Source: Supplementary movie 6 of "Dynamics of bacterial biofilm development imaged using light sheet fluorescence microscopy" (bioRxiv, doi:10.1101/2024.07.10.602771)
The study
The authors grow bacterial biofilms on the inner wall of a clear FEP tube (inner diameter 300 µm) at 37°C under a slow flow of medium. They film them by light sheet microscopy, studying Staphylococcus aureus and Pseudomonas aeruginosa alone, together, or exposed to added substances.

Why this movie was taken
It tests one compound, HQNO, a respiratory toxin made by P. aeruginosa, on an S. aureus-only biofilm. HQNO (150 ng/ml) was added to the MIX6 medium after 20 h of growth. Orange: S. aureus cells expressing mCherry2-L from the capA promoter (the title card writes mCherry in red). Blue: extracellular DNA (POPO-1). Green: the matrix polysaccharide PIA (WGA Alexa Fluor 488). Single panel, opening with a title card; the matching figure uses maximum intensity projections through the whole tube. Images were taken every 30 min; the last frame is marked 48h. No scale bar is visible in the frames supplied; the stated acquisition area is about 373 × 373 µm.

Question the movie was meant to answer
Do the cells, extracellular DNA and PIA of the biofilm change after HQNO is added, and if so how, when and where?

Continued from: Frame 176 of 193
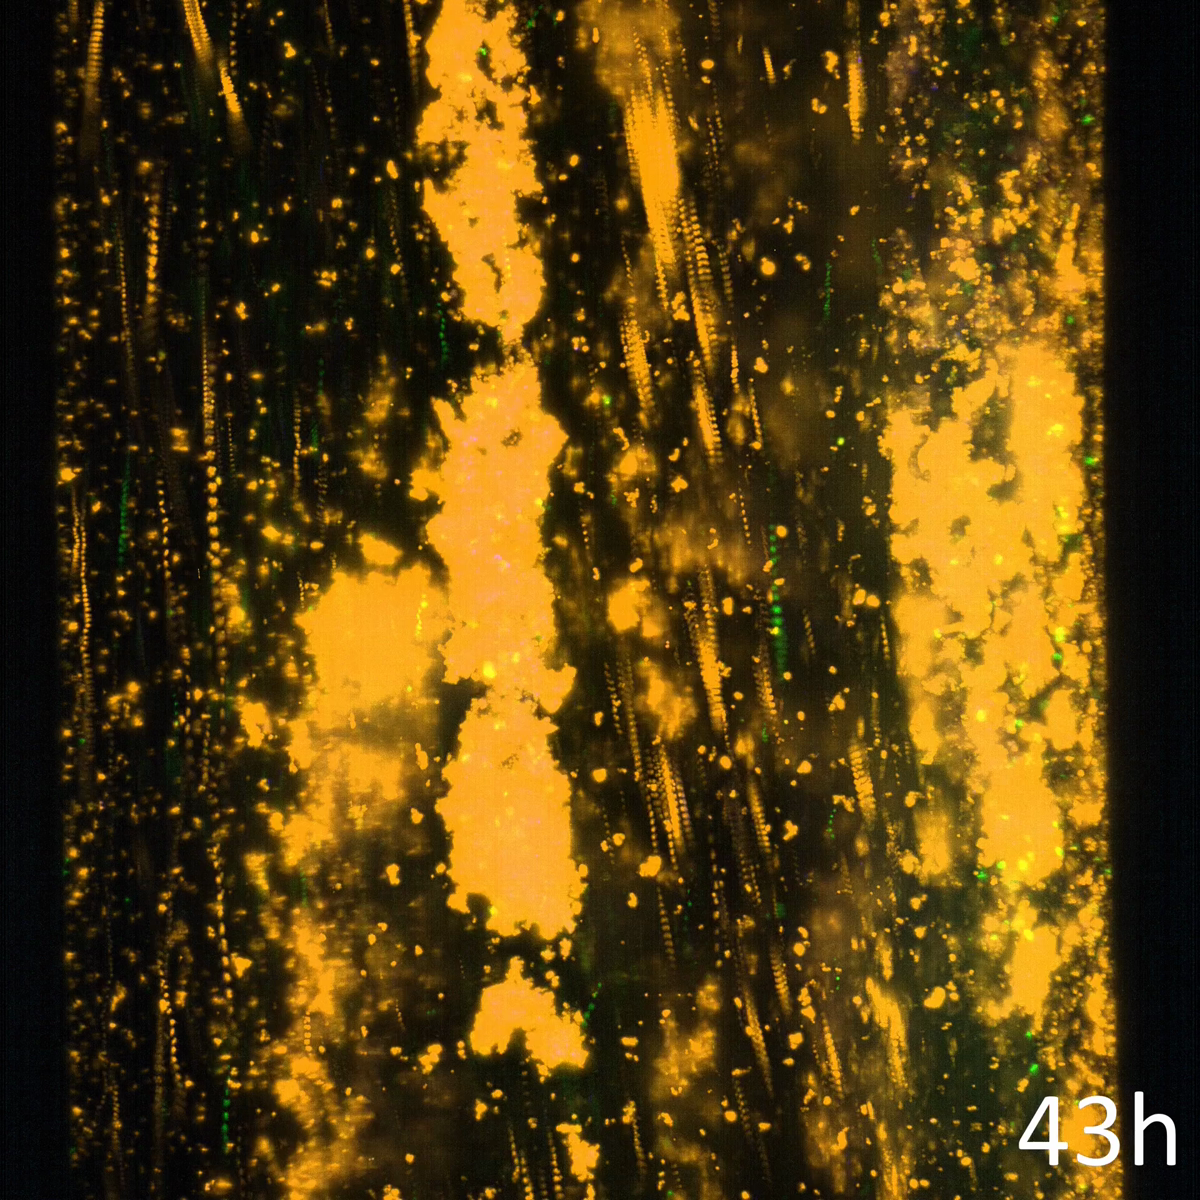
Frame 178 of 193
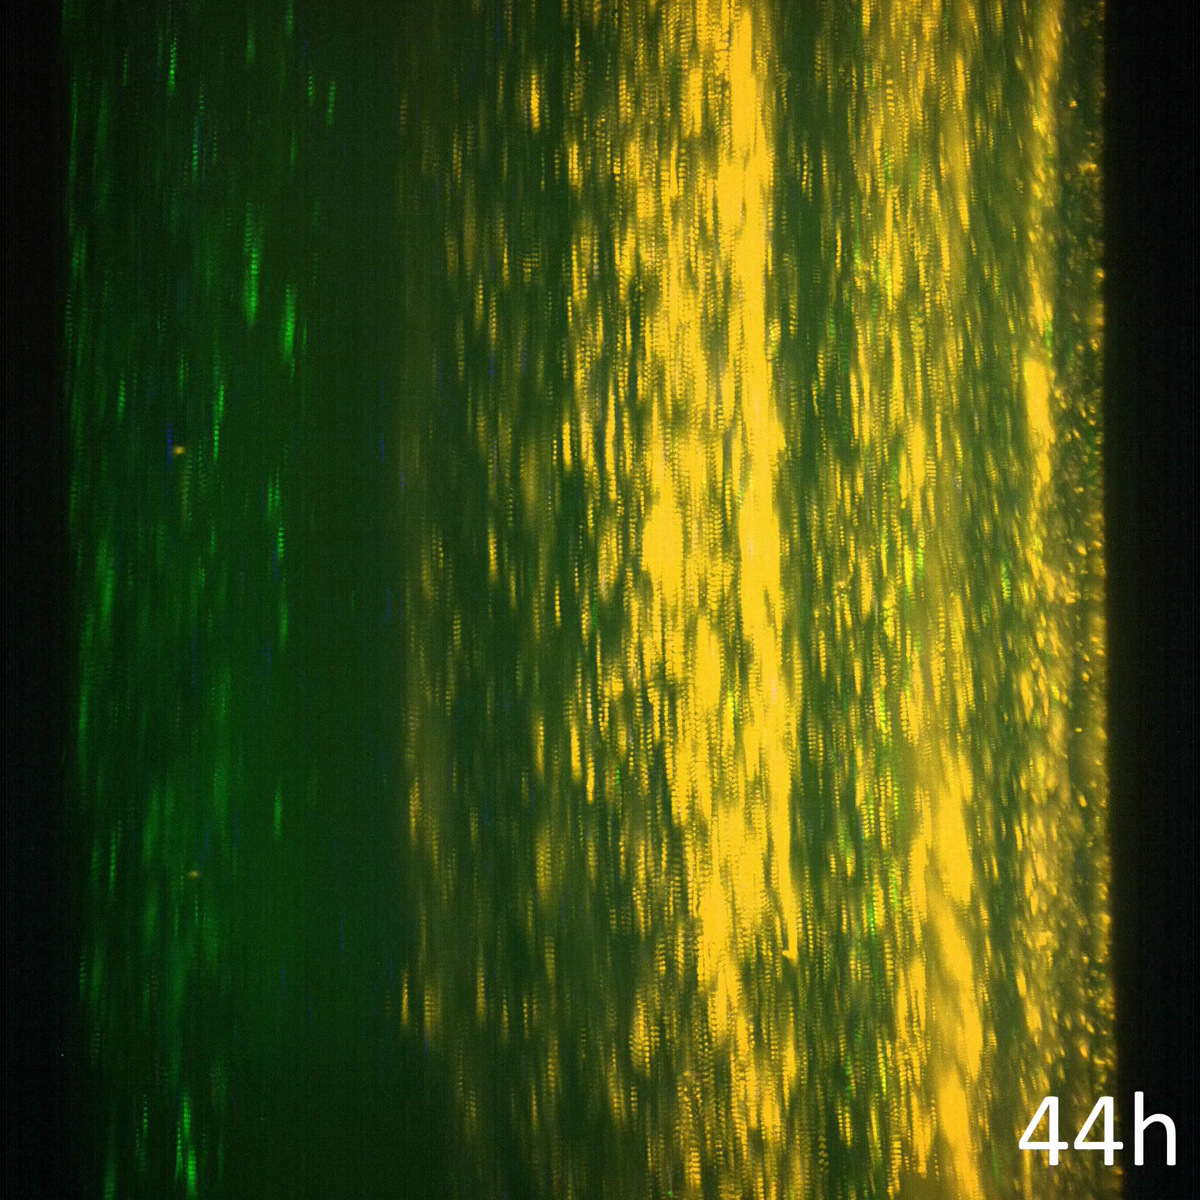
*Staphylococcus aureus* has now lost its attached architecture to near-complete sloughing. Between 43 and 44 h the main colony, its column and the wall colony's sheet disappear. So do the small clumps on the open wall: until now most kept their exact positions from one time point to the next, yet none is found in place now. Even the most firmly attached cells were therefore stripped, in a single step of half an hour.

In their place, dashed mCherry2-L tracks run along the tube, probably fragments carried by flow during the scan. They fill one side and leave the other almost free of mCherry2-L, as expected for laminar streams that barely mix. Only a thin fringe of undashed clumps beside the former wall colony looks attached. A pressure surge or passing bubble could have stripped the weakened biofilm, and material from upstream probably adds to the stream.

WGA haze and mCherry2-L-negative streaks rise too abruptly for PIA synthesis; shed matrix, lectin aggregates or rescaling are likelier. POPO-1 gives only faint streaks. About 24 h into HQNO, this looks mechanical rather than lytic, with the toxin's role unproven.

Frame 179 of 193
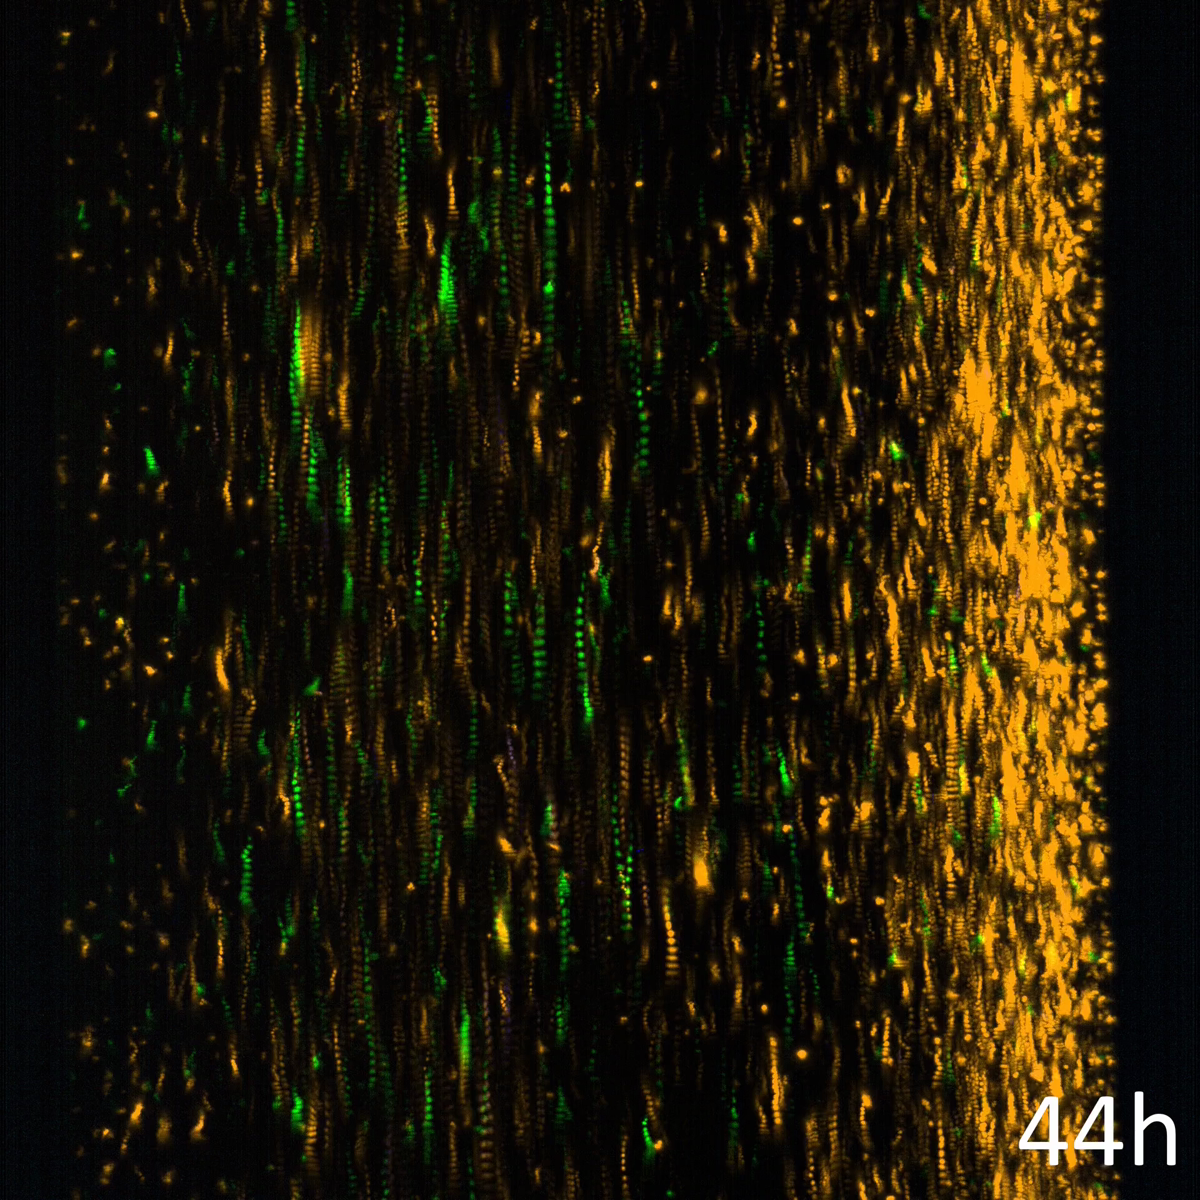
*Staphylococcus aureus* now persists here mainly as suspended clumps, with a dense belt of cells along the former wall colony's side. No thick colony has re-formed. mCherry2-L tracks have thinned mid-tube but now also cross the side that was nearly empty, so the cell-rich stream was only a passing arrangement. Drifting clumps keep arriving, which suggests continued break-up upstream rather than one surge.

Tracks are longest mid-tube and shorten to compact spots at both walls, as expected for laminar flow that is slowest at the wall. The belt, about 50 µm wide, probably combines slow, rolling and newly lodged cells; its outermost undashed clumps are the likeliest to be attached and could reseed growth.

The WGA haze has vanished, arguing against new, retained PIA, although rescaling may exaggerate its loss. Discrete WGA streaks, mostly lacking mCherry2-L, remain as carried debris or aggregates. POPO-1 is barely visible, so about 24 h into HQNO dispersal still shows no DNA burst.

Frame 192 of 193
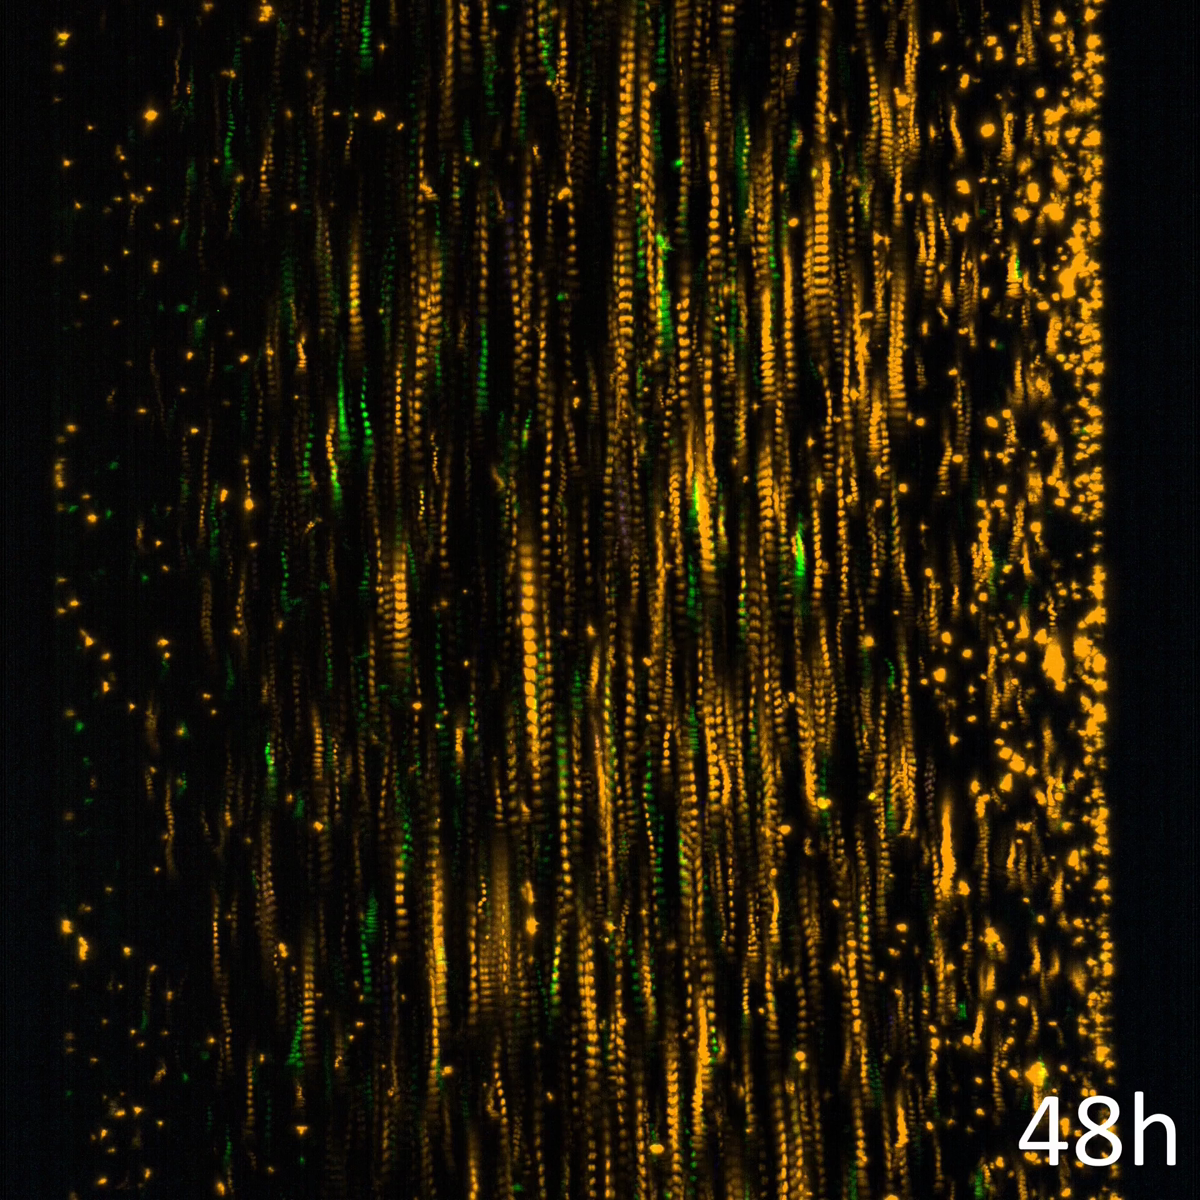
*Staphylococcus aureus* now persists as sparse attached clumps while the mobile cells around them drain away, then surge again. From early 45 h to late 46 h the dense belt thins from roughly 50 to just over 20 µm, and by 47 h only a fringe under 10 µm stays continuous, with separate rounded clumps beside it. Most of it was therefore slow-moving or loosely held cells, with a smaller anchored population beneath.

On the open wall about half the small clumps present late in 45 h keep their exact positions to the end, and the total there stays nearly constant, so attachment and loss roughly balance. The persistent clumps show no measurable enlargement: slow growth under HQNO, nutrient limits or shedding of daughter cells could each explain that.

At the first 48 h time point, drifting tracks are sparse and widely spaced dots, perhaps from faster flow. By the next, mCherry2-L tracks crowd mid-tube, too abruptly for division, so another upstream mass probably broke up.

WGA remains as scattered bodies, and POPO-1 stays barely visible. About 28 h into HQNO, thick biofilm has not re-formed and no DNA burst or retained PIA increase is evident. In the study's untreated tube biofilm still fills the view and POPO-1 rises strongly at this age, so the loss is consistent with an HQNO effect, but single tubes that differ in seeding cannot prove it.

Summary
*Staphylococcus aureus* builds biofilm by dividing in matrix-bound clusters while flow feeds, deforms and removes them. From 1 to 7 h, sparse clusters grew into compact colonies, mainly by division with some capture of clumps. From 9 h, mCherry2-L dimmed in colony interiors. POPO-1 spots rose sharply at 12–13 h, suggesting local lysis, dominated colonies at 15–17 h and weakened by 20 h. Small bright clumps colonised the open wall from 17 h.

After HQNO at 20 h, cells kept accumulating as clumps, streamers and a brighter colony rim. From 27 h, cohesive packets visibly crept or slid downstream. By 41–42 h these were large masses, and the main colony began losing its edge. Between 43 and 44 h nearly all the thick biofilm sloughed, including open-wall clumps that had mostly held their positions until then. To 48 h, only sparse, non-enlarging attached clumps and waves of drifting cells remained.

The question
Partly. All three components change after HQNO. Cells first increase (27 and 37 h; frames 125, 155), then travel in large masses (42 h; frame 173) and are nearly all sloughed by 44 h (frame 178), without thick regrowth by 48 h (frame 192). POPO-1 fades, mostly by 23 h, from colony interiors, with no later DNA burst. WGA shows patches, transient showers at 39–40 h and brief haze at 44 h, but no retained PIA increase.

The study's other tubes help with cause. In the untreated tube (movie 1) POPO-1 also dips, between about 12 and 18 h, so the early fade is not specific to HQNO. That tube then stays covered, and POPO-1 rises strongly to 42–43 h before the display saturates. Conditioned medium (movie 5) strips biofilm equally abruptly, near 24 h undiluted and 34 h diluted. HQNO-linked dispersal is therefore plausible, though slow, but seeding, flow history and display differ and each condition is one tube. In other work, HQNO at a much higher dose increased *S. aureus* biofilm (PMC2824698), so the effect may depend on dose, strain and flow.

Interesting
First, the colonies are displaced abruptly about every 5–5.5 h, at 15, 21, 26, 31, 37 and 42 h, with upstream jumps of up to tens of micrometres, clearest at 15, 21 and 37 h, while clumps fixed to the bare wall stay still. This looks like elastic recoil during regular flow interruptions. The displacements are clear, their cause inferred. Such jolts may work biofilm loose, although the final sloughing came 1–1.5 h after the last one. A recorded pressure and flow trace would test this.

Second, biofilm packets creep tens of micrometres per time point, then vanish within one. This suggests sliding or rolling with uneven grip until adhesion fails, so the matrix probably held cells to each other more firmly than to the wall. Faster imaging, controlled shear steps and adhesin or PIA mutants would test it.

Third, POPO-1 fades many hours before the sloughing and, unlike in the untreated tube, does not return. DNA loss might weaken anchorage, but bleaching or coincidence is possible, so confidence is low. DNase addition, a nuclease mutant, fresh POPO-1 late in growth and replicate tubes with and without HQNO would separate DNA loss, toxin and flow.

